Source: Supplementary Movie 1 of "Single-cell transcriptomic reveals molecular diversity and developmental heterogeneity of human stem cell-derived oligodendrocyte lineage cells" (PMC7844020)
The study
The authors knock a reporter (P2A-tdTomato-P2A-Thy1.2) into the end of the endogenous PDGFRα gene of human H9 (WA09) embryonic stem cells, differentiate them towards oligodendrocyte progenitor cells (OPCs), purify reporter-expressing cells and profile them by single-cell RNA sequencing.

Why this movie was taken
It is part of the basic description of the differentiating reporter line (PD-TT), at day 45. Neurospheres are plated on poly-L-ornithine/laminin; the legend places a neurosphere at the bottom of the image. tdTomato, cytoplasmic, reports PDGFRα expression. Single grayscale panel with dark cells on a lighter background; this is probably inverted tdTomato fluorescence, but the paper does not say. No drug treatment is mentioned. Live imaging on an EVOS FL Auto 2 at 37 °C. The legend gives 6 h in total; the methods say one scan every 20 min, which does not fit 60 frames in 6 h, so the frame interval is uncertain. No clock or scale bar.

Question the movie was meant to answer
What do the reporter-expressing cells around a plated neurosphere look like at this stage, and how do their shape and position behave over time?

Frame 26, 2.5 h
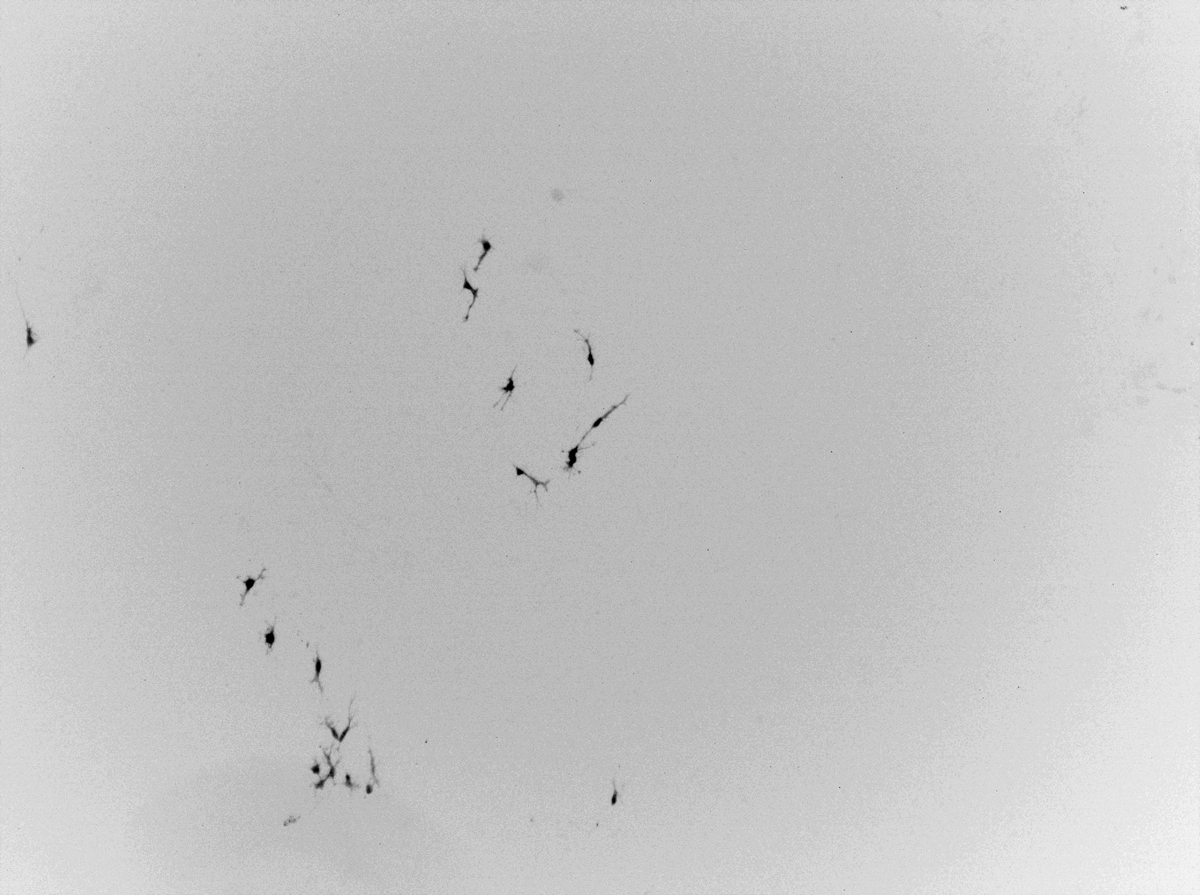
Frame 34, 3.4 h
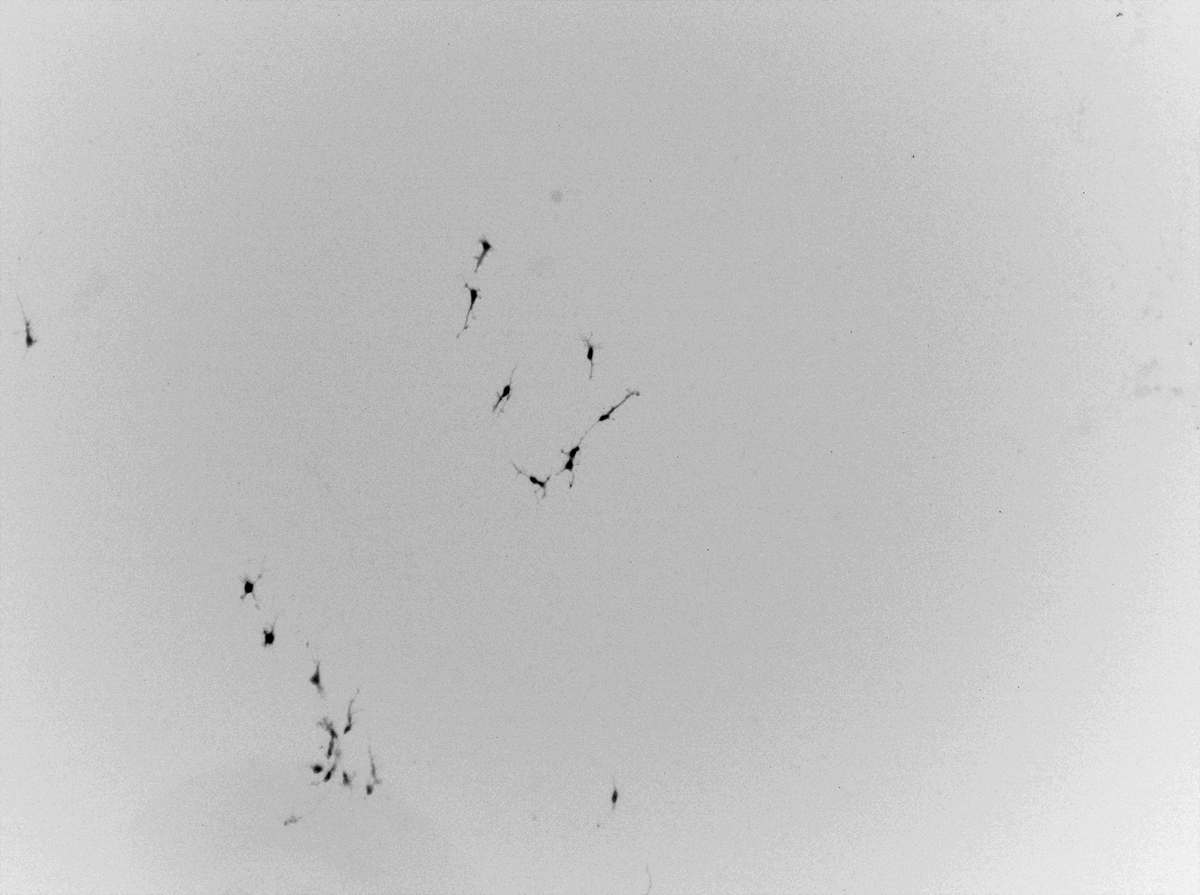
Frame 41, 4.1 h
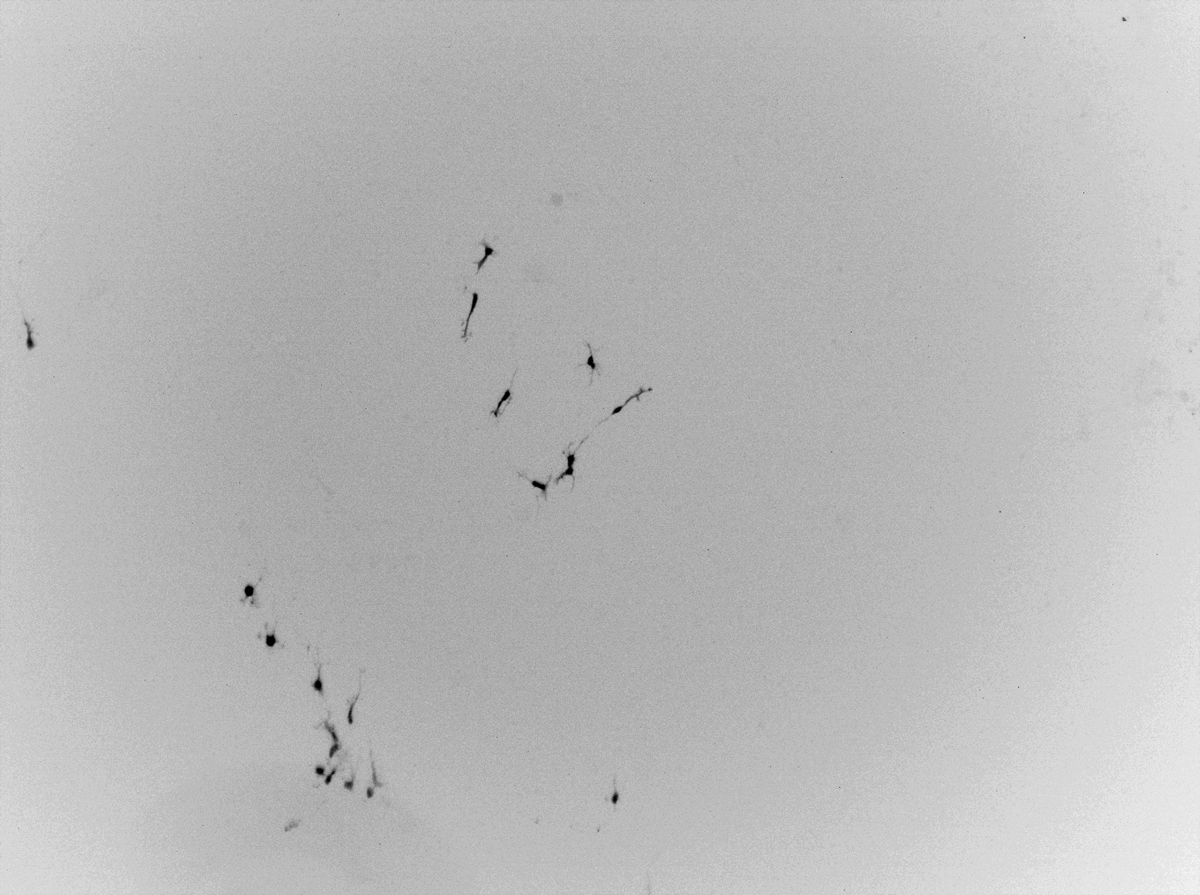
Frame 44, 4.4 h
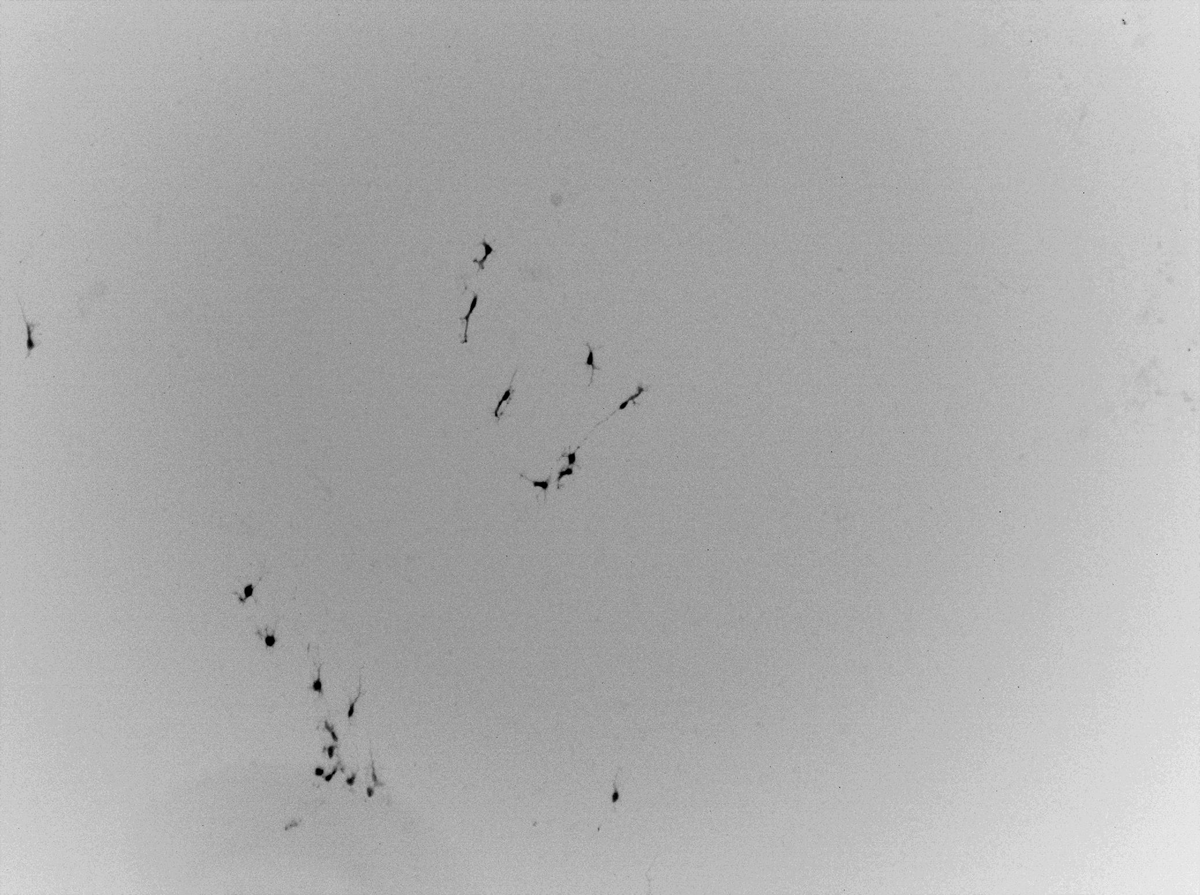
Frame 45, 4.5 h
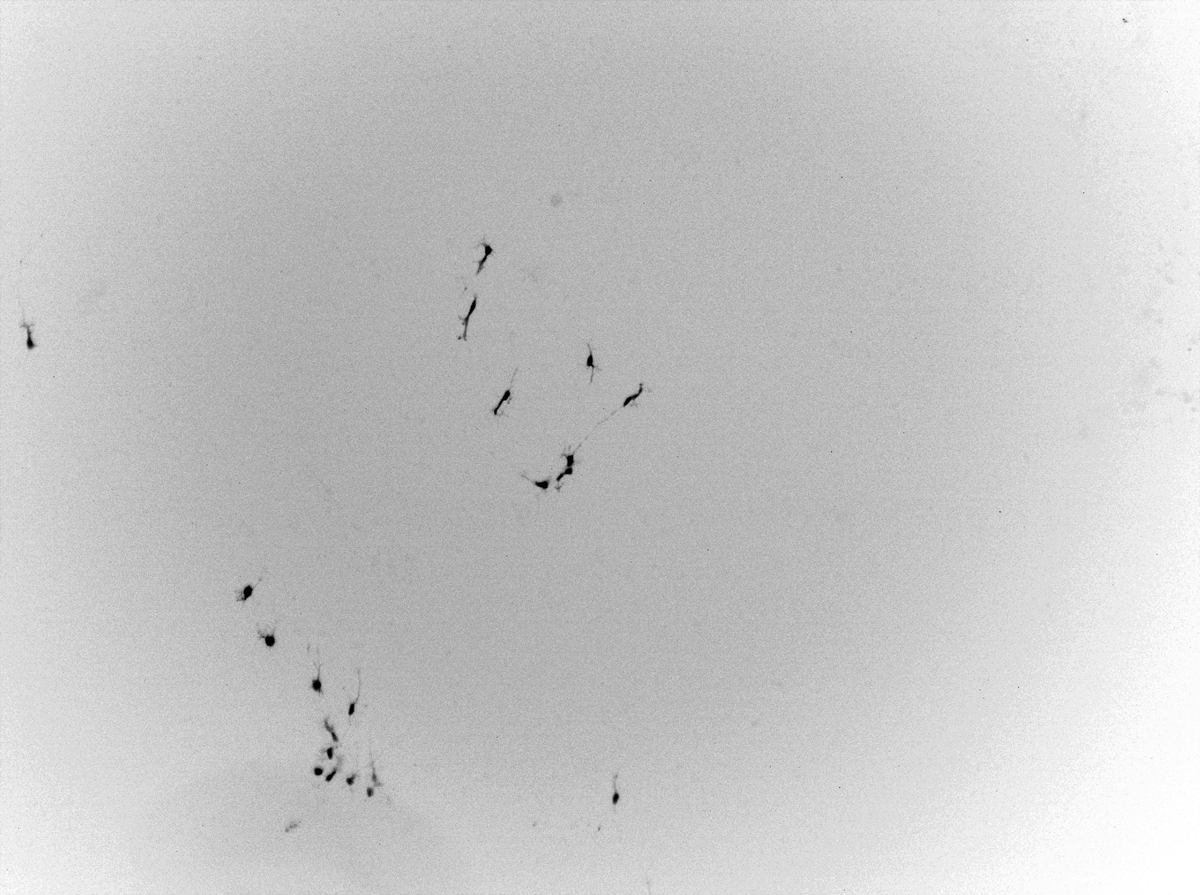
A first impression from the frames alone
A very thin strand links the presumed daughter to the cells it left for more than 3 h on the labelled clock. Frames show the strand from about 2.3 h, lengthening as the slim cell advances. It stays visible while the slim cell is parked (from 4.6 h) and is faint but still traceable late in the movie. Interpretations: an ordinary unreleased trailing process; a persistent post-mitotic intercellular bridge; or a membrane tether or nanotube to the sister or neighbour. The bridge reading is worth testing because the strand starts at a recent division site and its inner end reaches the cells there. A tether could also explain why forward progress stalls. The movie cannot show cytoplasmic continuity or a midbody.

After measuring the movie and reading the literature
Thin strand trails a newly divided OPC
After one human oligodendrocyte progenitor divides, one daughter moves off with a thin thread reaching back to the cells it left for about 27 frames; the thread may be an ordinary trailing process or a slow-to-cut bridge between sisters, and this single movie cannot tell which.

What decides between a bridge and a trailing process (a midbody label, dye transfer, cutting) cannot be tested in this movie, and the one kinematic test I could run did not discriminate. What follows is one strand after one division.

A spindle-shaped reporter cell rounds up at f9-14, is two-lobed at f15, and by f16 its two halves lie in line with an older neighbour. Summed darkness fits neighbour plus one daughter below and one slim daughter above, so the slim cell is well supported as a daughter. Of five long-rounded cells the detector found in this movie, only this one divides.

The slim daughter advances and a thin strand spans the gap, 14 px at f23 and about 87 px by f49. Every quarter measured stands above parallel flanks until f47-49; the innermost weakens at f50-51 and is near background by f52-53, while the outer part persists. The link is therefore secure for about 27 frames: 2.7 h on the legend clock, about 9 h if the Methods interval holds. A link to f60 is not supported. Sharpness and fine processes fall across the field late on, so the loss need not be a break.

A trailing process is my first choice, at about 50%. Two of two measured cells that did not divide have equally faint, free-ended processes, one at the rear of a cell that moved. The mother was already joined to the neighbour along this line before dividing. The strand fades from the inner end. Against this, the control processes are three to four times shorter and reach no cell, one control cell hardly moved, and the strand follows the cleavage axis. I had taken still beads as a sign of substrate attachment. They are still only once the soma has nearly stopped; during movement neither a fixed nor a stretched pattern beats the flanks, so that argument is withdrawn.

A drawn-out cytokinetic bridge stays at about 33%. No persistent midbody-like bead is resolved, but a small one would be missed. The tether-stall idea is not supported: the soma stays put after the inner strand is lost, though general retraction confounds this.

Movie 2 gave no usable division. The paper's text and the figures of this culture do not report it. The nearest paper opened describes post-division protrusions in chick neural crest, and hours-long abscission is known. Interest is low until continuity is tested.

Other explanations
1. Unsevered cytokinetic bridge drawn out between sisters: about 33%. For: starts at the cleavage site, on its axis, links two presumed sisters, length far beyond the control processes; 2.7 h is within known abscission times. Against: no single persistent midbody-like bead resolved, but beads near the pair at f40-46 could be one, and a small midbody would be missed. Also a trailing process with a short bridge at its inner end is not separable.
2. Tether or nanotube to the older neighbour: about 8%. For: pre-division contact. Against: inner end meets the upper lobe of the pair; lobe identity is inferred.
3. Process grown by the pair: about 6%. At f51-54 a separate pair process rises beside the strand, so part of the late 'link' may be it.
4. Artefact: about 3%. Far above parallel flanks on the same track over many frames.
Tether stalls the cell: not supported (n = 1). The soma slows from f47 and stops by f49-50 at about (637, 393); the inner strand is lost at f50-53 yet it does not resume to f60. Weak evidence, since all cells lose processes then.

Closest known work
Nearest: PMC6997949 (opened by keyword), a review of chick cranial neural crest cells: thin protrusions, part formed by dividing cells, mean 36 um, 13% passing cytoplasm, possibly long intercellular bridges. Same: migrating cells with a thin post-division link. Differs: chick embryo, transfer tested. Left as new: only the cell type and one time course.
PMC10075961 (opened): cerebellar granule cells joined by 1.25-3.3 um connections, some in migrating cells; fixed EM, far shorter.
PMC5823655 (opened): fibroblast sisters whose bridge is broken by migration traction; needs prior detachment; adherent cells 2-3 h.
PMC9603694 (opened): abscission about 1 h in HeLa, 8 h in naive mouse ES cells, about 1 h or less in mouse cortical stem cells.
PMC3648797 (opened): OPC soma translocation; the passages read describe no post-division strand.
PMC13298772 (not opened; abstract only): cerebellar granule-layer connections.

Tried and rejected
Bead stationarity: rerun during movement and withdrawn; no discrimination between static and stretched, and some flanks correlated as well. In a check unshifted r was 0.30-0.64, flanks up to 0.46. Geodesic null: contaminated. Movie 2 division search: 4 strict candidates, none a clean division; 180 loose round events, too crowded; the 20 longest looked at, none used. Blob tracks in a check lost the slim, left and lower cells; replaced by windowed centroids. A check printed nothing; rerun as a check. Clock unsettled: six round frames are 36 min or 2 h; I favour the 6-h legend, by inference.

